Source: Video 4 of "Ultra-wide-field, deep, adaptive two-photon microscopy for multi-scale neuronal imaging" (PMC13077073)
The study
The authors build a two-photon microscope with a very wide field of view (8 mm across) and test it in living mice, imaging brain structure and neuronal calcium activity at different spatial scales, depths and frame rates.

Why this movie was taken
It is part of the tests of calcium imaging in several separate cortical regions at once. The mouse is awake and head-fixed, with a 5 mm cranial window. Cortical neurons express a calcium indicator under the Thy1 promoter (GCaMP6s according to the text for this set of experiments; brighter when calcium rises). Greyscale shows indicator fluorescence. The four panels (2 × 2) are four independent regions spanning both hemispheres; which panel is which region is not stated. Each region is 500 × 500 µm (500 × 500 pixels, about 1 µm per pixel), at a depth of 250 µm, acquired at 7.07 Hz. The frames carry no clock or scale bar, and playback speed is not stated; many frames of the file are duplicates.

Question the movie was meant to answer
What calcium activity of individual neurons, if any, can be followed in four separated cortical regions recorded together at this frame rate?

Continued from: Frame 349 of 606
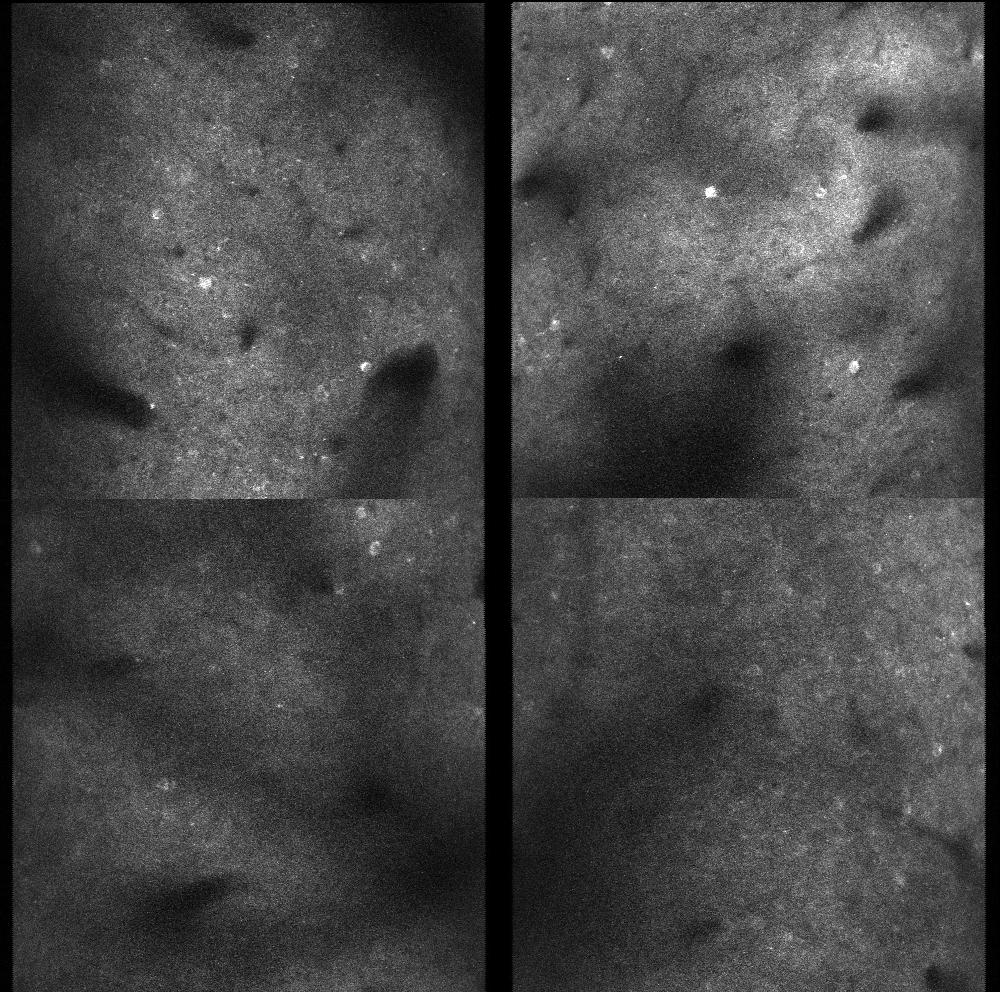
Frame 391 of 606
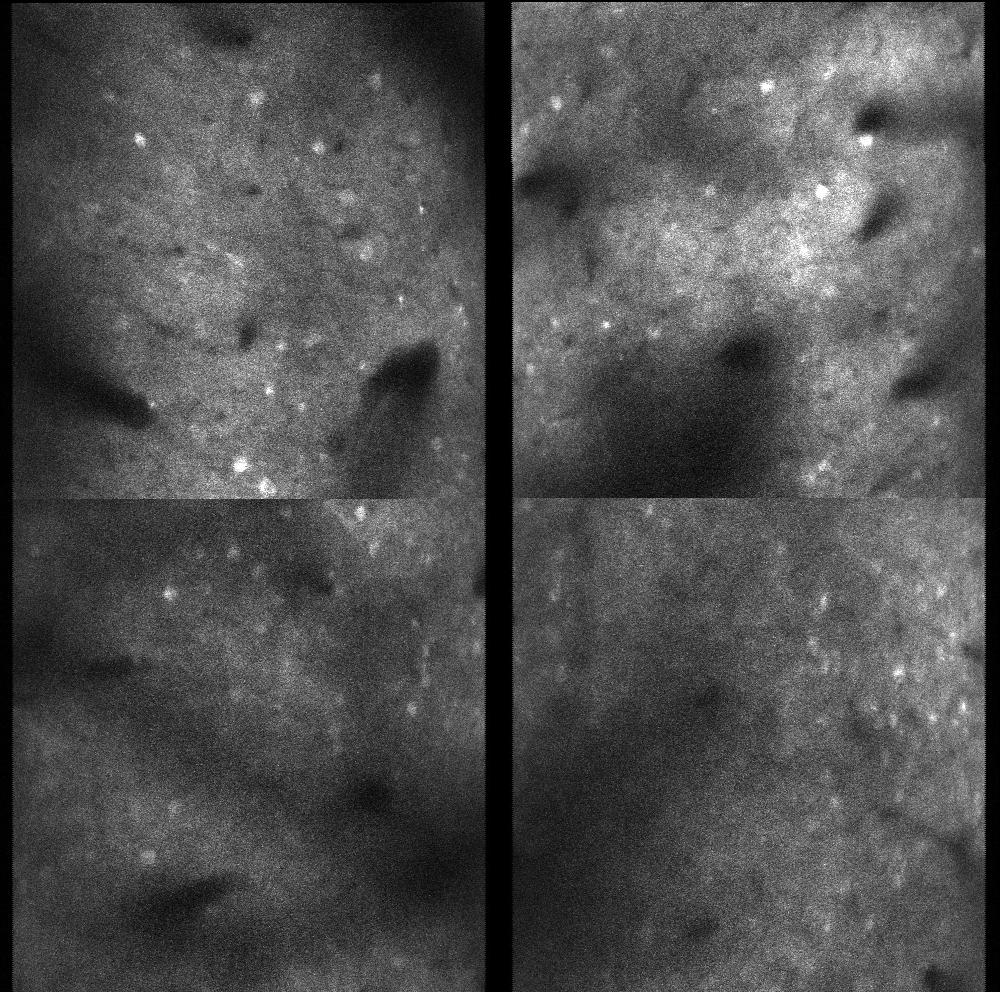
The cortex stays sparsely active, passes through a brief event in all four regions, quietens, then enters a fourth broad episode. The brief event, around frames 367 to 369, lights about 25 to 40 sites in each region and raises neuropil by 6 to 16%, most in the lower two. The tissue hardly moves, so this shared rise is the clearest sign that the regions can be recruited together without a large plane shift. The long-bright upper-left mid-field neuron is dark for one image then and returns in place, through a pause in firing or a small shift.

From frame 387 the sequence of the earlier onsets recurs: filled somata appear in all four regions, puncta vanish, cells in the lower regions stretch, and neuropil rises everywhere, first in the lower-left. This recurrence fits shared input, perhaps linked to movement or arousal, arriving with a plane shift. Beside the upper-right vessel, a brilliant soma appears and another lights by the vessel above it; upper-right neuropil is brightening too, so far no more than elsewhere. In the lower-left, one soma near the upper edge stays bright while its neighbour weakens.

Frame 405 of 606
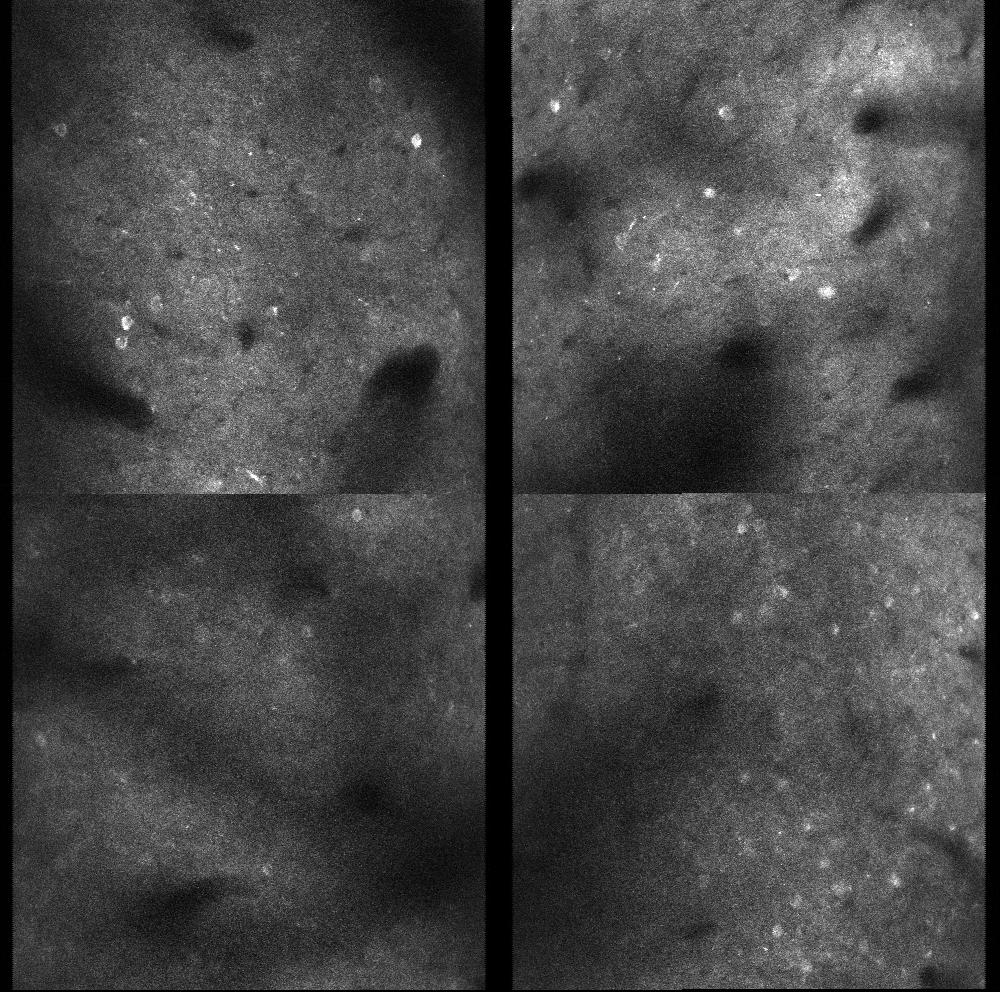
The fourth episode strengthens in all four regions, then lasts longest in the upper-right. Around frame 395, upper-right and lower-left neuropil both stand about a fifth above rest and the lower-right somewhat less; the lower regions then drop back, while the upper-right stays high for several more images before falling below rest by the end. A common volley followed by longer-lasting input or local excitation in the upper-right would explain this. At the peak, a field shift and blurred somata show movement, and fine puncta and rings return as the haze falls, so refocusing may exaggerate the decline.

Individual neurons follow different courses. The brilliant soma beside the vessel goes dark while the neuropil is still high, whereas a soma in mid-region brightens as the haze falls. A soma at the neuropil's lower edge drops out at the peak but returns in place and stays bright, so that gap is probably movement.

In the upper-left, an adjacent pair by the left-hand vessel shadow ends as bright rings, while another pair loses one member. The lower-left quietens, and scattered somata appear deeper into the lower-right field.

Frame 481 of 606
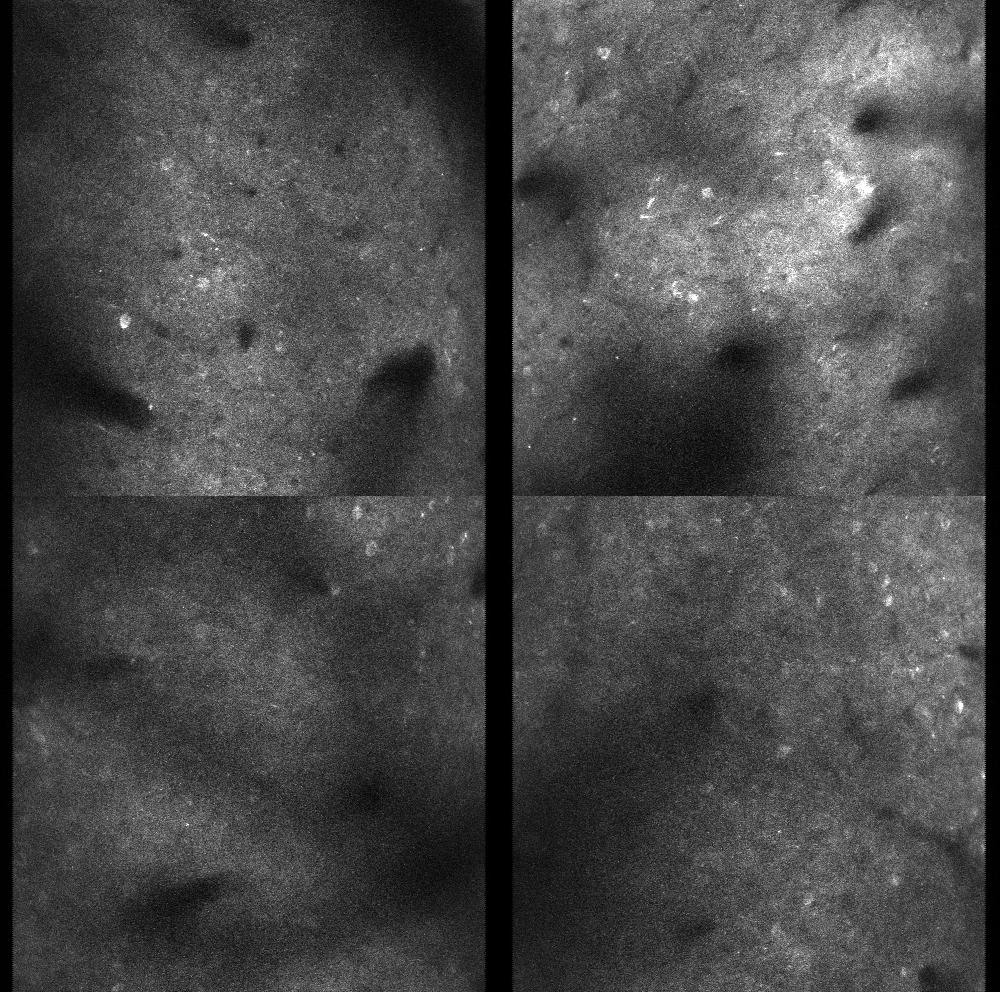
The cortex falls back to sparse firing after the fourth episode, and later two brief group events interrupt it. The bright somata of the episode fade within the next one or two images while vessels hold position, so their firing probably ended and calcium was cleared.

In the quiet phase, the upper-right soma at the top of the bright neuropil goes dark and relights many times, and an upper-left mid-field soma also fires repeatedly. Around frame 465, more than twenty upper-left somata, many of them rings, light together and the neuropil there rises by about a tenth, while a few upper-right somata near the vessels flash and are lost.

At the end, around frames 479 to 481, three regions become active together. Upper-right and lower-left neuropil rise by about 8 to 9%, and more than twenty lower-right sites light. In the upper-right the glow gathers beside a vessel, and short processes, probably dendrites, light with the somata. The plane stays in place, so this is real recruitment, but it is much smaller and shorter than the four broad episodes. The upper-left does not join as a population; in its pair by the left-hand vessel shadow, only the upper cell relights.

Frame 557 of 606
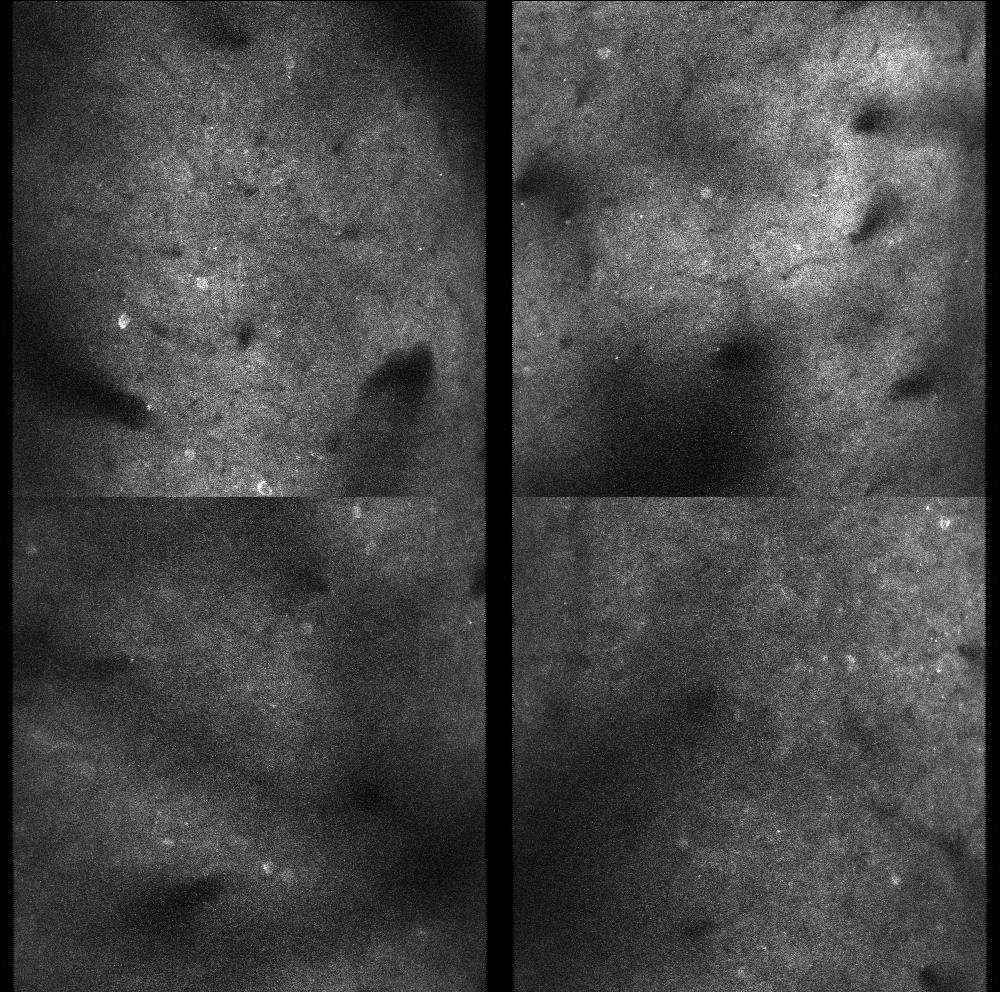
The brief multi-region event ends by the next image, and the cortex returns to sparse firing in which single neurons take turns. Upper-right neuropil dims while its bright somata and short processes vanish, as expected when input stops and calcium is cleared. Vessels and puncta hold position, so movement is an unlikely cause. The ringed soma near this region's upper left stays visible throughout, from repeated firing or high resting fluorescence. The remaining glow beside the vessel again looks like baseline.

The upper-left shows clear individual transients: a soma near the lower edge, then a mid-field cell, flash and go dark again. Around frame 541 about 25 of its sites light together with a smaller upper-right group, while both lower regions stay quiet. The lower-right has its own group flash near frame 521, when about twenty sites light for one image. These events rarely coincide, so local groups are recruited separately in this state. The soma above the left-hand vessel shadow flashes near frame 541, goes dark and ends as a bright ring: the same neuron probably fired again.

In the lower-left, a long-visible upper-edge soma weakens gradually as a small group lights mid-field. One lower-right soma near the upper edge brightens at the end.

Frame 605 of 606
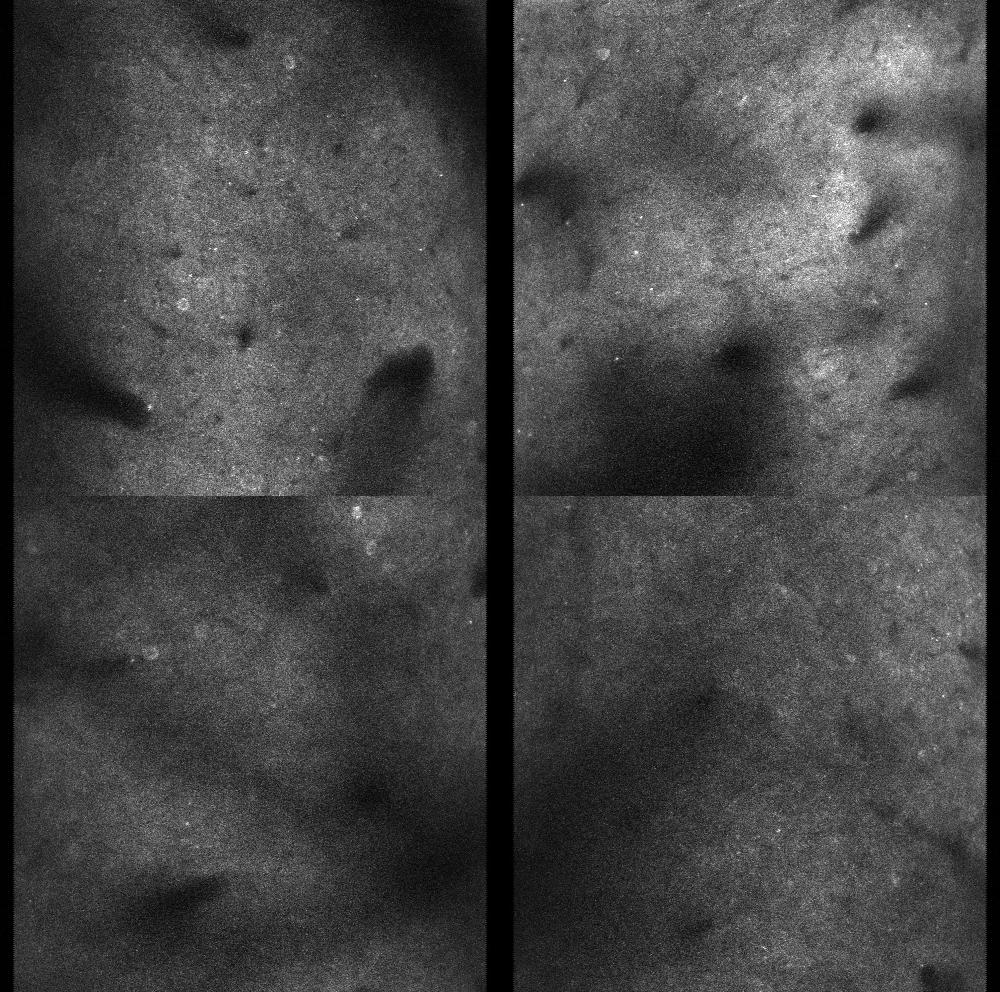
The cortex stays mostly sparse to the end, with neurons firing briefly in turn. Vessels and puncta hold position, so calcium transients explain this turnover. Around frames 591 to 593 neuropil rises once more: by 5 to 9% in all four regions for one image, then only in the two upper regions, where about fifteen sites each light, before everything fades. This is a small shared event, far weaker than the broad episodes and without displacement of the tissue.

In the upper-left, the soma above the left-hand vessel shadow and the lower-edge cell go dark by the next image, one neuron near the right-hand vessel shadow flares once, and a mid-field soma ends as a ring. In the upper-right, single somata flash beside a vessel and right of the large vessel shadow, and a neuropil patch there brightens in the last image, perhaps local input, but too late to follow.

One lower-left upper-edge soma fades and strengthens again, favouring renewed firing over resting fluorescence alone. The lower-right loses its upper-edge cell, shows scattered somata, some of which had fired there before, then quietens.

Individual neurons can thus be followed in all four regions while the plane is stable. Population rises reached every region, though the largest repeated ones were in the upper-right.

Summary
Pyramidal neurons in four cortical regions report spiking through GCaMP6s: spikes admit calcium, the indicator brightens, and clearance dims it. The file gives no clock, so times are frame numbers. Transients mostly fill one image, so images are probably about a second or more apart.

Most of the time, sparse, changing sets of somata fire in turn. Four broad episodes interrupt this (about frames 97–117, 151–191, 253–273 and 387–403). In each, many somata light and neuropil rises in all four regions, by about 10 to 28%; the upper-right usually rises most, to 22–38%, and stays up longest. The upper-left has its own surges (frames 79 and 175, about 22% and 32%). Briefer group events, with the tissue still, involve several regions (frames 21, 367–369, 479–481, 591–593) or mainly one (303, 465, 541). Shared input, perhaps linked to movement or arousal and amplified locally, probably drives the broad rises.

During all four episodes the field slips by several micrometres, puncta vanish and cells stretch, so some apparent recruitment is movement.

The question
Yes, while the plane is stable. The same cells go dark and relight in place in all four regions: roughly a hundred sites each in the upper-left and lower-right, and about forty each in the upper-right and lower-left, flash at least three separate times, although some of these sites are puncta or background fluctuations. An upper-left mid-field soma and an upper-right soma at the top of the bright neuropil fire dozens of times. Lower-right somata return at the same spot at widely separated times (for example frames 5, 205, 343, 429 and 471).

Tracking is unreliable during the four episodes, when plane shifts swap cells. Unknown playback timing prevents measuring rates, lags between regions or single spikes, and no traces are shown.

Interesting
Neuropil in the four regions rises and falls together (correlations of about 0.64 to 0.89 over the whole movie), weaker and patchier between episodes (about 0 to 0.55). In other awake mice, populations across cortex change together with movement and arousal (PMC11136495). I am confident of the shared rises, less of their cause. Running and pupil records would test it.

Plane shifts of several micrometres are known in behaving mice and distort signals (PMC7318612), and a plane nearer the surface would brighten everything. Here the large upper-right vessel shadow brightens too, so part of the rise may be optical. Against displacement as the whole cause, neuropil and somata rise one image before the tissue slips at frame 97, and all four regions rise at frames 367–369 with almost no slip. A calcium-insensitive red marker would measure the optical part.

The larger upper-right response could mean region-specific input or stronger local excitation, but expression and vessel shadows also differ. Imaging and silencing of input axons would test it.

Two lower-left upper-edge somata stay visible for most of the movie and change brightness slowly. They may fire often, have high resting calcium or express more indicator. Targeted recording, plus local silencing, would distinguish these.

